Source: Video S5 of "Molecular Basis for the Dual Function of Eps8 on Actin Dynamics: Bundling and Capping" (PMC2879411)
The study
The authors map which parts of the actin-binding region of Eps8 (residues 648–821) act on actin filament ends and which act on filament sides, using purified proteins, electron microscopy, point mutants, cells and C. elegans.

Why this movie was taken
It is one of a set of cell-free assays that differ in the capping protein or Eps8 fragment added (none, gelsolin, wild-type Eps8, mutants or fragments). Polystyrene beads 2 µm in diameter, coated with N-WASP, sit in a medium of purified F-actin, ADF, profilin and Arp2/3 complex. Here the addition is GST-fused Eps8-Δcap (V689D L693D, two changes in helix H1 designed to disrupt barbed-end capping), listed at 10 µM. There are no cells. Single panel, phase contrast, 20× objective, no fluorescent marker. The reaction was incubated for at least 30 min before recording; one image every 30 s for 20 min. No scale bar or clock is printed.

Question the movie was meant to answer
With this mutant as the added protein, does an N-WASP-coated bead move, and what happens to the actin around it over 20 min?

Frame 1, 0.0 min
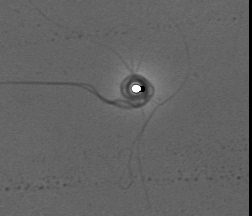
This is actin motility rebuilt from purified parts. N-WASP on the bead activates Arp2/3, which branches new filaments off existing ones at the bead surface. ADF disassembles older filaments, and profilin delivers the recycled monomers to barbed ends. In related reconstitutions, capping most barbed ends saves monomers and funnels them to new filaments at the bead, which speeds propulsion (PMC4506460); the dense gel breaks symmetry and pushes the bead ahead of a comet tail. Here the only added candidate is Eps8-Δcap, built to lose capping, so the test is whether its remaining activity, expected to be side-binding and bundling, can support propulsion.

After at least 30 min of reaction, actin has assembled around the bead, but not as a comet. Phase-dense actin wraps it in curved, looping strands, though phase rings from the bead itself add to the innermost bands. A thick cable leaves this coil, splitting and rejoining along its length, as bundled filaments would. Finer cables radiate from the opposite side, the longest traceable far from the bead, and another bends past the bead and forks. Single filaments would be invisible here, so each line must be many filaments together. Probably uncapped ends elongated freely and gathered into bundles. The mutant need not have bundled them: in this study's movie without any capper, the bead sits among similar cables, and crowding agents such as methylcellulose can bundle actin without a bundling protein (PMC2443286), though whether one is present here is not stated. One frame cannot show whether the bead moves.

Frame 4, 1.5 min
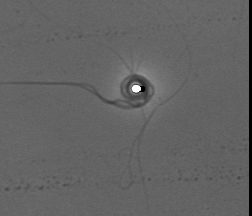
The bead is not being propelled. It holds its place among the fixed background specks for 1.5 min, whereas beads in related reconstitutions with a working capper typically travel about a micrometre or more per minute. One short interval cannot tell a stalled reaction from a bead stuck to the glass or tethered by its own cables.

The actin is also nearly static. The thick cable keeps the same splits and rejoining points. If new filaments were being added at the bead and pushing this cable out, those landmarks should have moved away from the bead, and they have not. Subunits could still turn over within the cable without changing its shape. Such a fixed shape suggests filaments held together side to side, fitting the bundling proposed earlier, though adhesion to the glass could add to it. Only the thin outer cables look fainter along their far stretches, more likely because they drift out of focus than because ADF has dismantled them.

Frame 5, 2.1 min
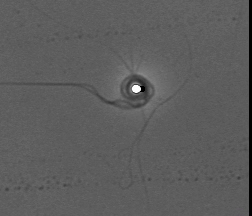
The system did not visibly advance. The bead keeps its place among the fixed specks, and the coil and the splits of the thick cable are unchanged, so there is still no sign of new actin pushing bead and network apart. A 30 s step adds little, because slow propulsion could go unnoticed in it.

The thick cable's far, straight stretch may have shifted sideways very slightly while its end at the bead stayed put. If real, that is the sway of a flexible cable anchored at the bead, and it would weaken the idea that glass adhesion holds the whole cable in shape. The thin cables near the bead's upper side and beyond the fork look fainter at their far ends, but the whole frame has lost contrast and their paths are the same. ADF-driven loss therefore remains unproven, and bundled filaments persisting around a stalled bead is still the simplest reading.

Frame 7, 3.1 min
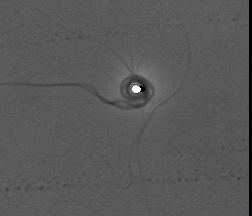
The free parts of the actin cables are bending while the bead stays stalled. The bead keeps its place among the fixed specks, and the coil and the splits of the thick cable beside it are unchanged, so branching at the N-WASP surface still shows no sign of driving motion. Beyond the bend in the forked cable, the upper arm swings toward the bead and settles into a smoother bow, while the bend itself holds. The thick cable's far stretch also takes on a shallow wave, supporting the sway suspected earlier.

These movements fit flexible bundles, pinned at a few points and bent by thermal motion or slight flow. Elongation between pinned points could also buckle a cable, but nothing here shows added length. One thin cable above the bead can now be followed further out, which favours focus over ADF disassembly for its earlier fading. The small side loop near the fork has almost vanished, but with cables shifting like this, it may simply have left focus.

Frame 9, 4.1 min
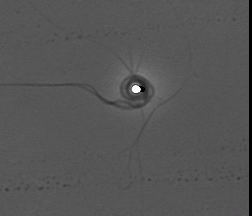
The actin cables are still flexing around a stalled bead, and the latest bends are relaxing. The shallow wave in the thick cable's far stretch has flattened, and the forked cable runs straighter between its bend and its fork, while the lower end of one branch swings sideways. Bending that reverses within a minute fits thermal motion or weak flow acting on elastic, partly pinned bundles. Buckling by steady elongation would be expected to deepen instead, so that idea weakens.

The side loop near the fork is visible again, following much the same path as before. This supports loss of focus rather than ADF disassembly for its earlier disappearance, since rebuilding the same loop so quickly is unlikely. The coil, and the splits of the thick cable next to it, remain unchanged, and the bead keeps its place among the fixed specks. Any filament turnover here is therefore not being converted into visible propulsion about 4 min into the recording, although slow subunit exchange inside the bundles would not show.

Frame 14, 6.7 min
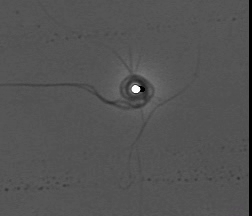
The forked cable is swinging about its attachment points while the bead stays stalled, now through 6.7 min. Beyond the bend, its upper arm moves steadily away from the bead from about 4 min, by roughly one bead diameter, far more than its slight swing inward around 3 min. A one-way swing lasting minutes fits weak flow, or a bent bundle slowly straightening, better than thermal jitter alone; with both ends of the arm unclear, added length cannot be excluded. The arm reaches a fixed speck by about 5.6 min and still turns there at 6.7 min, so it may have caught on it, though they could simply overlap in projection. More of the arm's far end is visible, but a change of focus could reveal it without new assembly.

At the fork, the cable now leads most clearly into one branch, and the other's junction has faded. The bundles may be separating or tilting out of focus; ADF severing is not shown. The coil and the thick cable's splits persist, so the bundled actin near the bead remains stable without producing visible propulsion.

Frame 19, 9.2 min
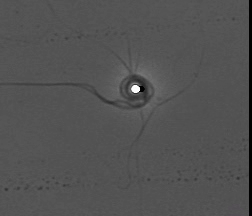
The actin around the bead is holding its architecture instead of growing into a comet tail. The bead has kept its place among the fixed specks for over 9 min, while in this study's gelsolin movie the bead covers more than ten diameters in that time. If N-WASP and Arp2/3 were still building a dense, pushing gel, the coil should thicken or the thick cable's splits move outward. Neither happens, so little gel can be accumulating at the surface; balanced subunit exchange would not show.

Some actin near the bead does become easier to see. The fine cables radiating from it look denser and can be followed further out, although the fixed specks have not sharpened. Bundles gaining filaments would do this, but so would cables tilting into focus, and the no-capper movie shows similar strengthening without Eps8.

The forked cable's upper arm still passes the same speck, but its free end has swung further out, as if pivoting there. The long upper cable, visible since the start, is shifting its far part toward the bead's side, and a second faint cable starts to show to its outer side. No cable is clearly thinning or breaking, so ADF is not visibly dismantling them.

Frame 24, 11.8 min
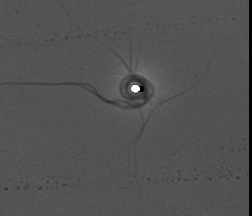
The slack actin cables keep swinging while the bead and the actin coiled around it hold still through 11.8 min. The forked cable's upper arm continues outward and comes off the speck it had crossed since about 5.6 min, now running past it with a gentler curve. Either a weak attachment let go or the two only overlapped in projection. The easing of its bend fits an elastic bundle straightening, perhaps helped by slow flow.

At the fork, both branches again join the main cable clearly. This argues against the bundles having separated earlier and favours tilting or focus. The long upper cable's far part shifts clearly further toward the bead's side, and around 11 min it runs almost without a break into one of the cables radiating from the bead, so they are probably one long bundle that is losing its bow. The faint cable on its outer side stays in view with a shallow sag.

The cables close to the bead, including the trunk above the fork, look somewhat denser than at 9 min, which could mean filaments joining them or better focus. The thick cable's splits have not moved outward, so there is still no visible sign of propulsive assembly.

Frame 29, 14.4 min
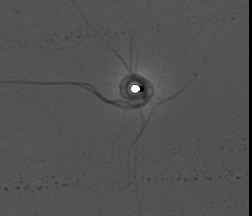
The slack actin bundles are still moving around a stalled bead. The forked cable's upper arm, which had swung furthest from the bead at 11.8 min, drifts part of the way back over the next two and a half minutes and lies across the same speck again by about 13.8 min. The return undoes only a small part of its outward swing since the start. It fits an elastic bundle moved by weak flow and thermal motion. Crossing the speck twice could mean a weak sticky contact, but overlap in projection explains it as well.

The long upper cable's far part shifts further toward the bead's side, as it has done since about 7 min. Around 13 min it lines up with the radiating cable, supporting one long bundle, though a gap remains by 14.4 min. On its outer side, the faint cable now sags as an arch. Steady deepening could come from flow, from its ends approaching each other or from elongation between them. The thick cable's far stretch tilts slightly while its splits stay put, so it too is flexing rather than being pushed outward.

The coil has not thickened and no tail has formed. Whatever subunit exchange continues with Eps8-Δcap, it is still not producing visible propulsion.

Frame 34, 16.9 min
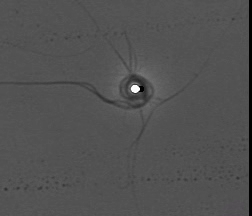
The bead is still stalled, and the free actin bundles continue to rearrange around it. The forked cable's upper arm straightens where it crosses the speck and edges away from the bead again, as an elastic bundle in weak flow would. Its far end can now be followed further out. The middle cable above the bead develops a bow and is distinctly denser and traceable further out than at 14.4 min. The specks have not sharpened, so a focus change of the whole field does not explain this; the cable may be tilting into focus or gaining filaments and length. Below the fork, the two branches drift closer together.

The long upper cable's far part shifts further toward the bead's side and nearly closes the gap to the radiating cable, as expected if they are one bundle straightening. The arched cable, in view since about 9 min, keeps sagging deeper and curves up at one end toward this long cable, which it may meet or merely overlap.

The coil and the thick cable's splits are unchanged, so the network near the bead persists with Eps8-Δcap without a comet tail, and any added actin goes into cables rather than into pushing.

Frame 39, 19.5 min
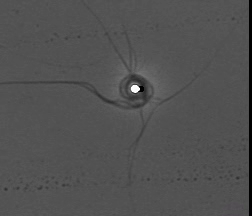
The bead ends the recording close to where it began, with no comet tail, while the slack actin bundles keep rearranging. The long upper cable now joins the radiating cable in one smooth line by 19.5 min, strengthening the one-long-bundle reading; its far part has shifted the same way for over 10 min as its bow straightened. The arched cable keeps sagging toward the thick cable. Such one-way shifts suggest slow flow, relaxation or elongation on top of thermal motion, and the frames do not separate these.

The forked cable's upper arm bows smoothly just past the speck again, so any contact there is weak. Below the fork, the two branches, approaching each other since early on, converge along their lower stretch. Zipping by a bundling activity could do this, but crossing in projection would look the same.

The coil and the thick cable's splits persist. Over nearly 20 min, then, Eps8-Δcap has not supported visible propulsion here. The bead in this study's no-capper movie also stalls among cables, while those with gelsolin or wild-type Eps8 move on comet tails. This fits lost capping: uncapped ends would consume monomers away from the bead. The cables do not by themselves show the mutant's bundling, and adhesion or tethering could contribute.

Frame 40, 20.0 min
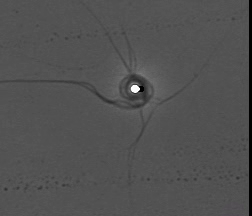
The actin system ends as it has run throughout: a stalled bead, with flexible bundles shifting around it. In this last 30 s the thick cable's far stretch rises slightly into a shallow bow while its splits stay in place, so the free cable is again bending without being pushed outward from the bead.

The forked cable's upper arm swings back onto the speck and bends more sharply there, a repeat that favours a weak, reversible contact, though overlap remains possible. Its bend near the bead and one branch junction below look fainter; similar fading reversed earlier, so tilt or focus is likelier than ADF severing. The branches still converge lower down, without clear further zipping. The arched cable remains in view and sags slightly further.

At 20 min, with Eps8-Δcap, filaments persist as cables without a comet tail. Because similar cables form around a stalled bead with no capper added, this outcome reports the missing capping activity; it does not test how much the mutant's bundling adds.

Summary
In this assay, N-WASP on the bead activates Arp2/3 to branch actin, while ADF and profilin recycle subunits. A capper limits growth away from the bead and so favours filaments at its surface (PMC4506460), where a dense gel pushes it. With Eps8-Δcap, actin had already formed a coil and long cables by 0 min, and no comet formed later. The bead kept its place among the fixed specks through 20.0 min, and the coil and the thick cable's splits persisted, so there was no visible propulsive assembly.

The slack cables kept moving. The forked cable's upper arm swung outward by roughly four bead diameters, mostly from about 4 to 11.8 min, with only small reversals. The long upper cable, visible since 0 min, lost its bow as its far part moved roughly six diameters one way, and a faint arched cable sagged deeper from about 9 min. Such sustained shifts suggest slow flow, relaxation or elongation on top of thermal bending. The fine cables near the bead also became denser and traceable further out while the fixed specks did not sharpen, so either they tilted into focus or bundles slowly gained filaments.

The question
The movie clearly answers what happens to this bead: it does not move. It shifts only with the background specks, by less than a tenth of its diameter relative to them. Actin persists as a coil and flexible cables, without a comet tail; the thick cable's splits are the best landmarks.

It answers only partly why. In this study's companion movies, the no-capper bead and the Eps8-Δcap Δbund bead also stall among cables, while the gelsolin bead travels over 25 diameters and the wild-type Eps8 bead about 7, both on comet tails. Lost capping therefore fits. Cables alone do not show the mutant's bundling, since they form without Eps8; crowding agents such as methylcellulose can bundle actin (PMC2443286), though their presence here is not stated. Turnover is invisible, adhesion or tethering could hold this bead, and more beads per condition are needed.

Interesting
1. A short strand under the bead, faint at 0 min, grows denser and clearly meets the forked cable at 9.2, 14.4 and 20.0 min. It could be a tether gaining filaments, or a strand tilting into focus and overlapping (moderate confidence in the contact, low in a bond). Labelled actin in three dimensions, or pulling the bead with an optical trap, would test it.

2. The branches below the fork lie clearly apart at 3.1 min, are closer by 14.4 min and converge lower down by 20.0 min. The mutant could be zipping them together, though drift, crowding and projection are alternatives (low confidence). Comparing branch closure across many beads with Δcap, Δcap Δbund and no addition, and imaging labelled Eps8 at the junction, would help.

3. The thick cable seems continuous with the coil around the bead. Long bundles may have wrapped around it as they grew, perhaps trapping it (moderate confidence in the wrapping, low in trapping). A similar wrap surrounds the Δcap Δbund bead, so this need not require Eps8 bundling. Imaging from the start of the reaction would show how the coil forms; adding gelsolin afterwards, or cutting the cable by laser, would test whether the bead can be freed.

